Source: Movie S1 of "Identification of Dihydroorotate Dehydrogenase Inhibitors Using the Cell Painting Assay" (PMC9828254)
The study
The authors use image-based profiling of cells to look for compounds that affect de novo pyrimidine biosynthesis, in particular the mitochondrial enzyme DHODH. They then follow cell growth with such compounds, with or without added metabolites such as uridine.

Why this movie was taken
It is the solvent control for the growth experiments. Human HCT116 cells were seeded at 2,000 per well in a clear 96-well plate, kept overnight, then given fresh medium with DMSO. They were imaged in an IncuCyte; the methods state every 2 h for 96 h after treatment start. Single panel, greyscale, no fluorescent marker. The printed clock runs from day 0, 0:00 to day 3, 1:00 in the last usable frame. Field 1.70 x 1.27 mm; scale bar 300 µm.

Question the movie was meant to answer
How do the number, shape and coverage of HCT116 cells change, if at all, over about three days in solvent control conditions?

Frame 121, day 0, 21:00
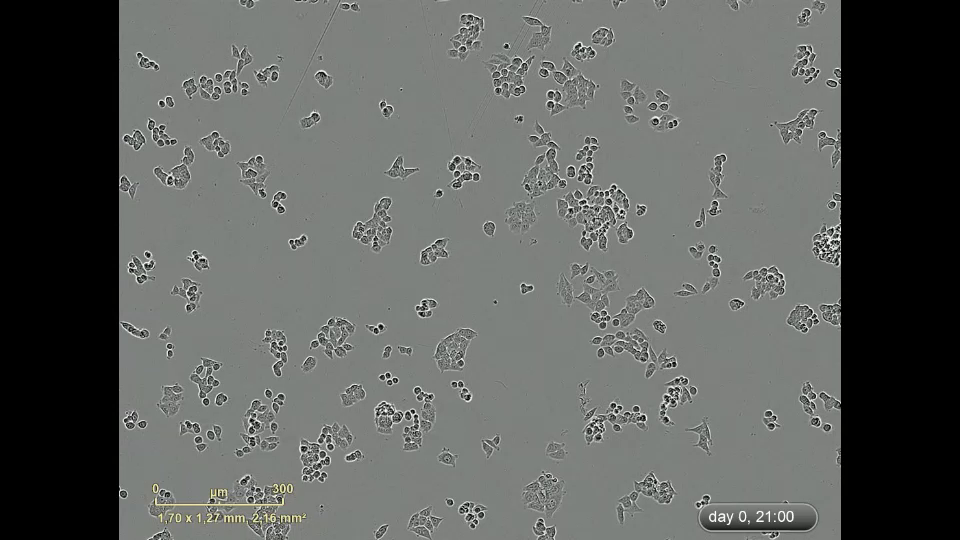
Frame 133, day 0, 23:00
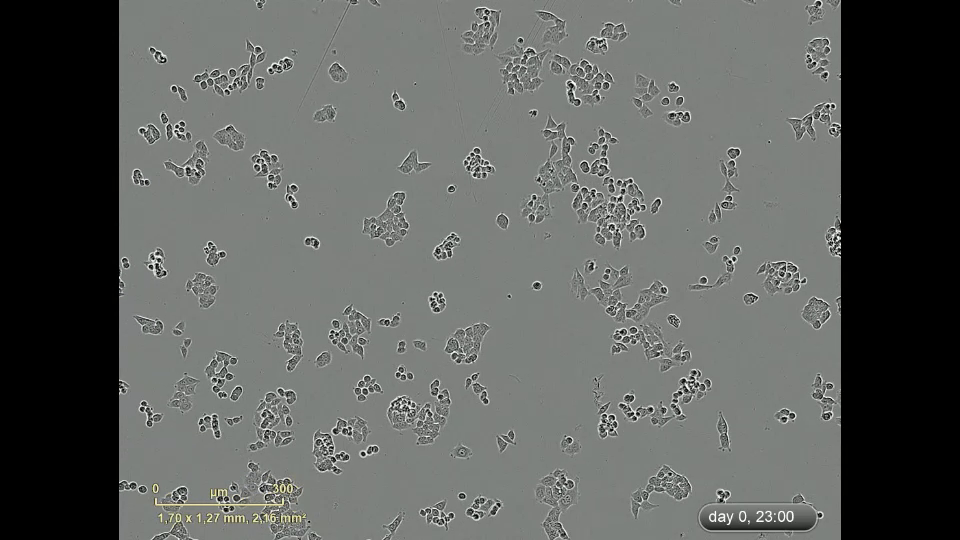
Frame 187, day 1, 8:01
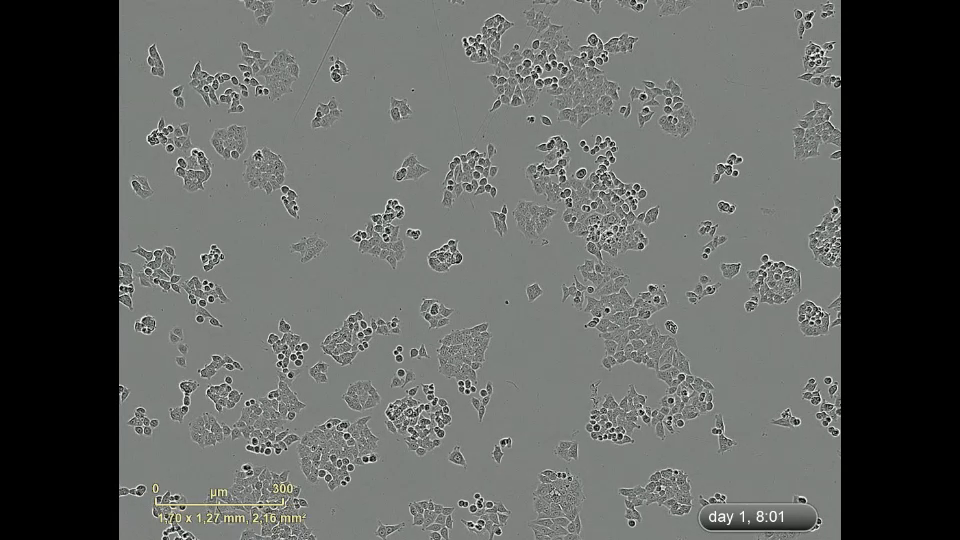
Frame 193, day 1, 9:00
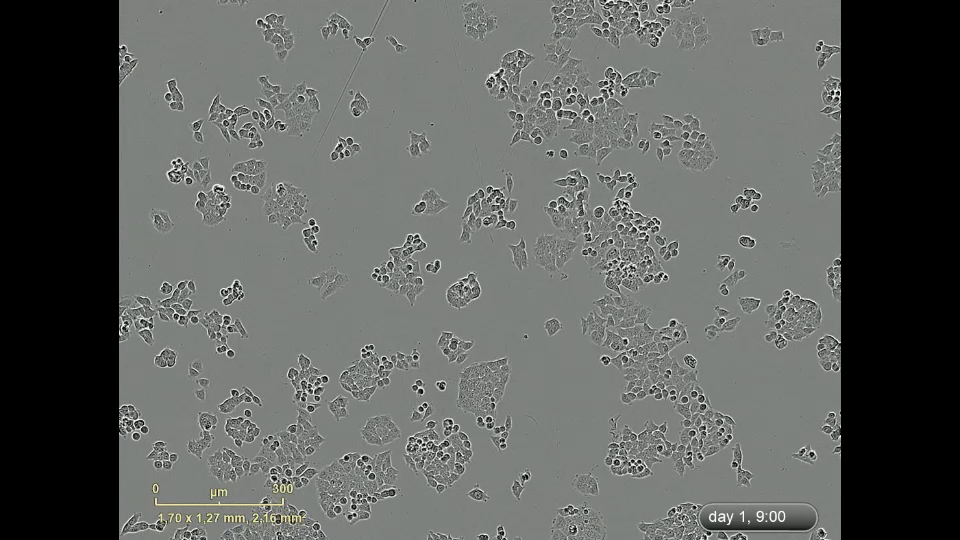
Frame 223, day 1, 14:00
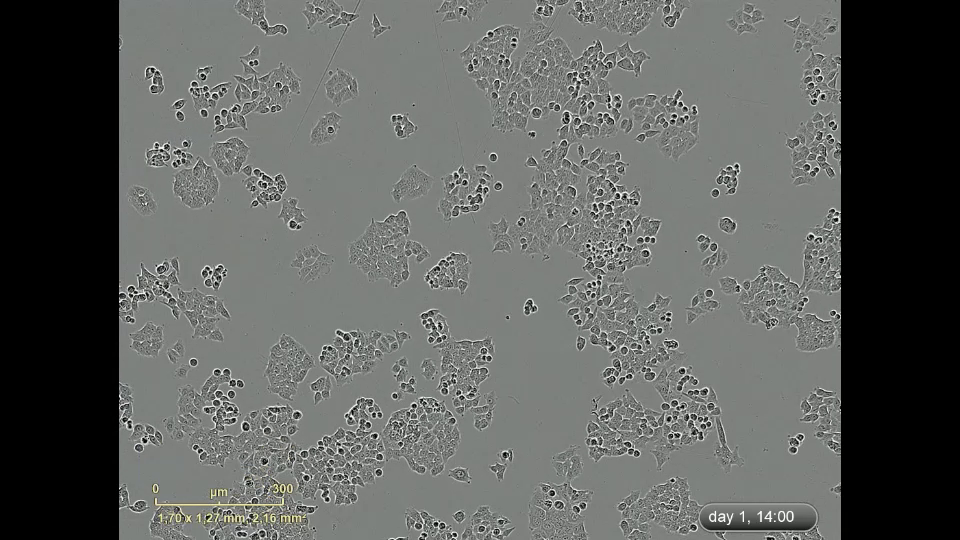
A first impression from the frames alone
One island switches as a unit between beaded and smooth states, about half a day apart, which may be a clonal mitotic rhythm. Frames show: the island is beaded at day 0 21:00, a smooth disc from 23:00 to day 1 5:00, beaded again at 7:00-8:01 and flat by 11:00-14:00. The larger island beside it is out of phase, with round cells at 1:00 and 5:00. Both share the same medium, so the trigger is local. Established: cells round in mitosis for about an hour, and recent sisters keep similar cycle timing. Inference: an island descended from few founders could round almost as a whole once per cycle, so beading would report clonal synchrony. The alternative is collective actomyosin contraction independent of the cycle. The gap between beaded episodes is shorter than the usual doubling time of this line, and each episode lasts longer than one mitosis. Simple synchrony therefore does not fully fit, and a mixed mechanism is plausible.

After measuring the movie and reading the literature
Cancer-cell islands round up every 14 hours
Patches of colon cancer cells about a tenth of a millimetre wide tend to go through bumpy spells, most likely waves of cell division, about every 14 hours and out of step with neighbouring patches, in 4 of 4 freely growing wells but not in 2 of 2 wells where growth stalls.

What could not be tested comes first: no lineage, nuclei or contractility can be measured here, so common descent is inference.

The island at the right edge does alternate. Hourly stabilised crops show it smooth at 10-14 h, beaded about 15-21 h, a smooth disc at 24-29 h, beaded about 31-35 h and flat at 37-42 h. Dark-spot counts agree broadly but are uneven within episodes. That is two episodes and one interval, 14-15 h. The first reader caught the end of the first. Cells round a few at a time, so the island does not switch as one unit. Its area rises about 1.5-2 fold across the first episode; the second could not be measured. The larger neighbour is out of phase and less tidy.

One interval proves no rhythm, so I measured round-cell density in 106 um windows after subtracting the well mean. The main movie peaks at 14 h (0.23, CI 0.13-0.35), as do three other growing wells (0.25-0.28). Detrending, three thresholds and surrogates that keep ordinary persistence leave the peak in all four, and in both halves of the three long movies. About two thirds to three quarters of windows show it at the middle threshold: 34/51, 36/49, 37/51 and 63/83. In two growth-stalled wells there is no 14 h peak: 6/43 and 10/46 windows. This is not only because round cells become rare there: in early images, with similar density, growing wells still give weak positive values (0.06-0.21) and stalled wells negative ones. One stalled well hints at a slower rhythm, near 17-18 h. Neighbouring windows in growing wells are nearly uncorrelated, which rules out a shared trigger or scan artefact.

Division is the best reading: the period is near the 16 h average division time reported for HCT116, the island grows, and the rhythm fails when growth stalls. Mask area doubles in 16-19 h, a little longer than 14 h. Episodes outlast one mitosis probably because divisions are staggered and daughters re-spread slowly (inference). One test did not help: round cells are paired more than chance in stalled wells too, so pairing alone is no proof of division.

Sister and cousin cycle times are correlated in HCT116 (0.73 and 0.34), so descent from few founders would give this pattern; shared attachment time or neighbour coupling would too.

The paper shows only confluence curves and stills a day apart. The principle is known in this line; what is left as new is a label-free, patch-level view of it in four growing wells. The main movie's treatment label remains uncertain, and the conclusion needs only that the well grows freely.

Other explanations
1. Cycle-independent actomyosin contraction (about 7%). For: the outline tightens somewhat when beaded, and contractility was never measured. A doublet test did not discriminate: strong spots have a close neighbour more often than random in growing wells (0.57-0.58 vs 0.33-0.38) but also in stalled wells (0.41-0.43 vs 0.13-0.14). Against: period near the division time, island larger after episode 1, rhythm missing where growth stalls. A drug that stops growth might also alter contractility.
2. Shared attachment time or neighbour coupling rather than descent (about 25% as main cause of the synchrony). Compatible with all measurements; only lineage tracking separates it.
3. Shared external trigger, focus or scan artefact (under 2%). Against: well mean subtracted, neighbouring windows uncorrelated, stalled wells have similar stage jumps without the peak.
4. Circadian gating (about 3%). Against: the peak is at 13-15 h, not 24 h.
5. Blebbing or death as main cause (under 3%). Against: cells re-spread and the island grows.

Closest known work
Nearest: PMC6299096 (opened): HCT116 lineage tracking; division time about 16 h; sister correlation 0.73, cousin 0.34, mother-daughter about 0. Same line, and related cells share cycle timing, which predicts local mitotic waves. Different: tracked fluorescent cells; no island-scale rounding rhythm in the passages read. What is left as new: a label-free, local 14 h rounding rhythm in HCT116 patches, lost in stalled wells.
PMC7018508 (opened): neuroblastoma and mouse ES cells, cycle correlations to second cousins; same principle, no colony morphology in the passages read.
PMC4625853 (abstract only): culture-wide mitotic synchrony in airway epithelium.
PMC2007842 (abstract only): spatial distribution of mitoses in fibroblast colonies, 1952.
Searches 19-21, 27-28, 33-35, 38 found no closer match in the open literature.

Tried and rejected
Tests that could not be run: lineage/clonality, nuclear counts before and after episodes (2.36 um per pixel, flat sheets unresolved), founder-number dependence, contractility.
Went against or did not help: doublet excess also present in stalled wells; 17 of 51 main-movie windows lack the expected signs; in images 0-32 the main-movie peak is only 0.06; s003 early shows a dip at 7 h (-0.30) and a rise toward 17-18 h (0.13-0.19), which may be a slowed rhythm, so "absent" applies to the 14 h peak only; detrending lowered the main-movie peak from 0.23 to 0.17.
Discarded: island area after 31 h (mask merges); isolated-colony tracking (colonies merge); block-shuffled null of a check (also breaks persistence), replaced by AR(1) surrogates.

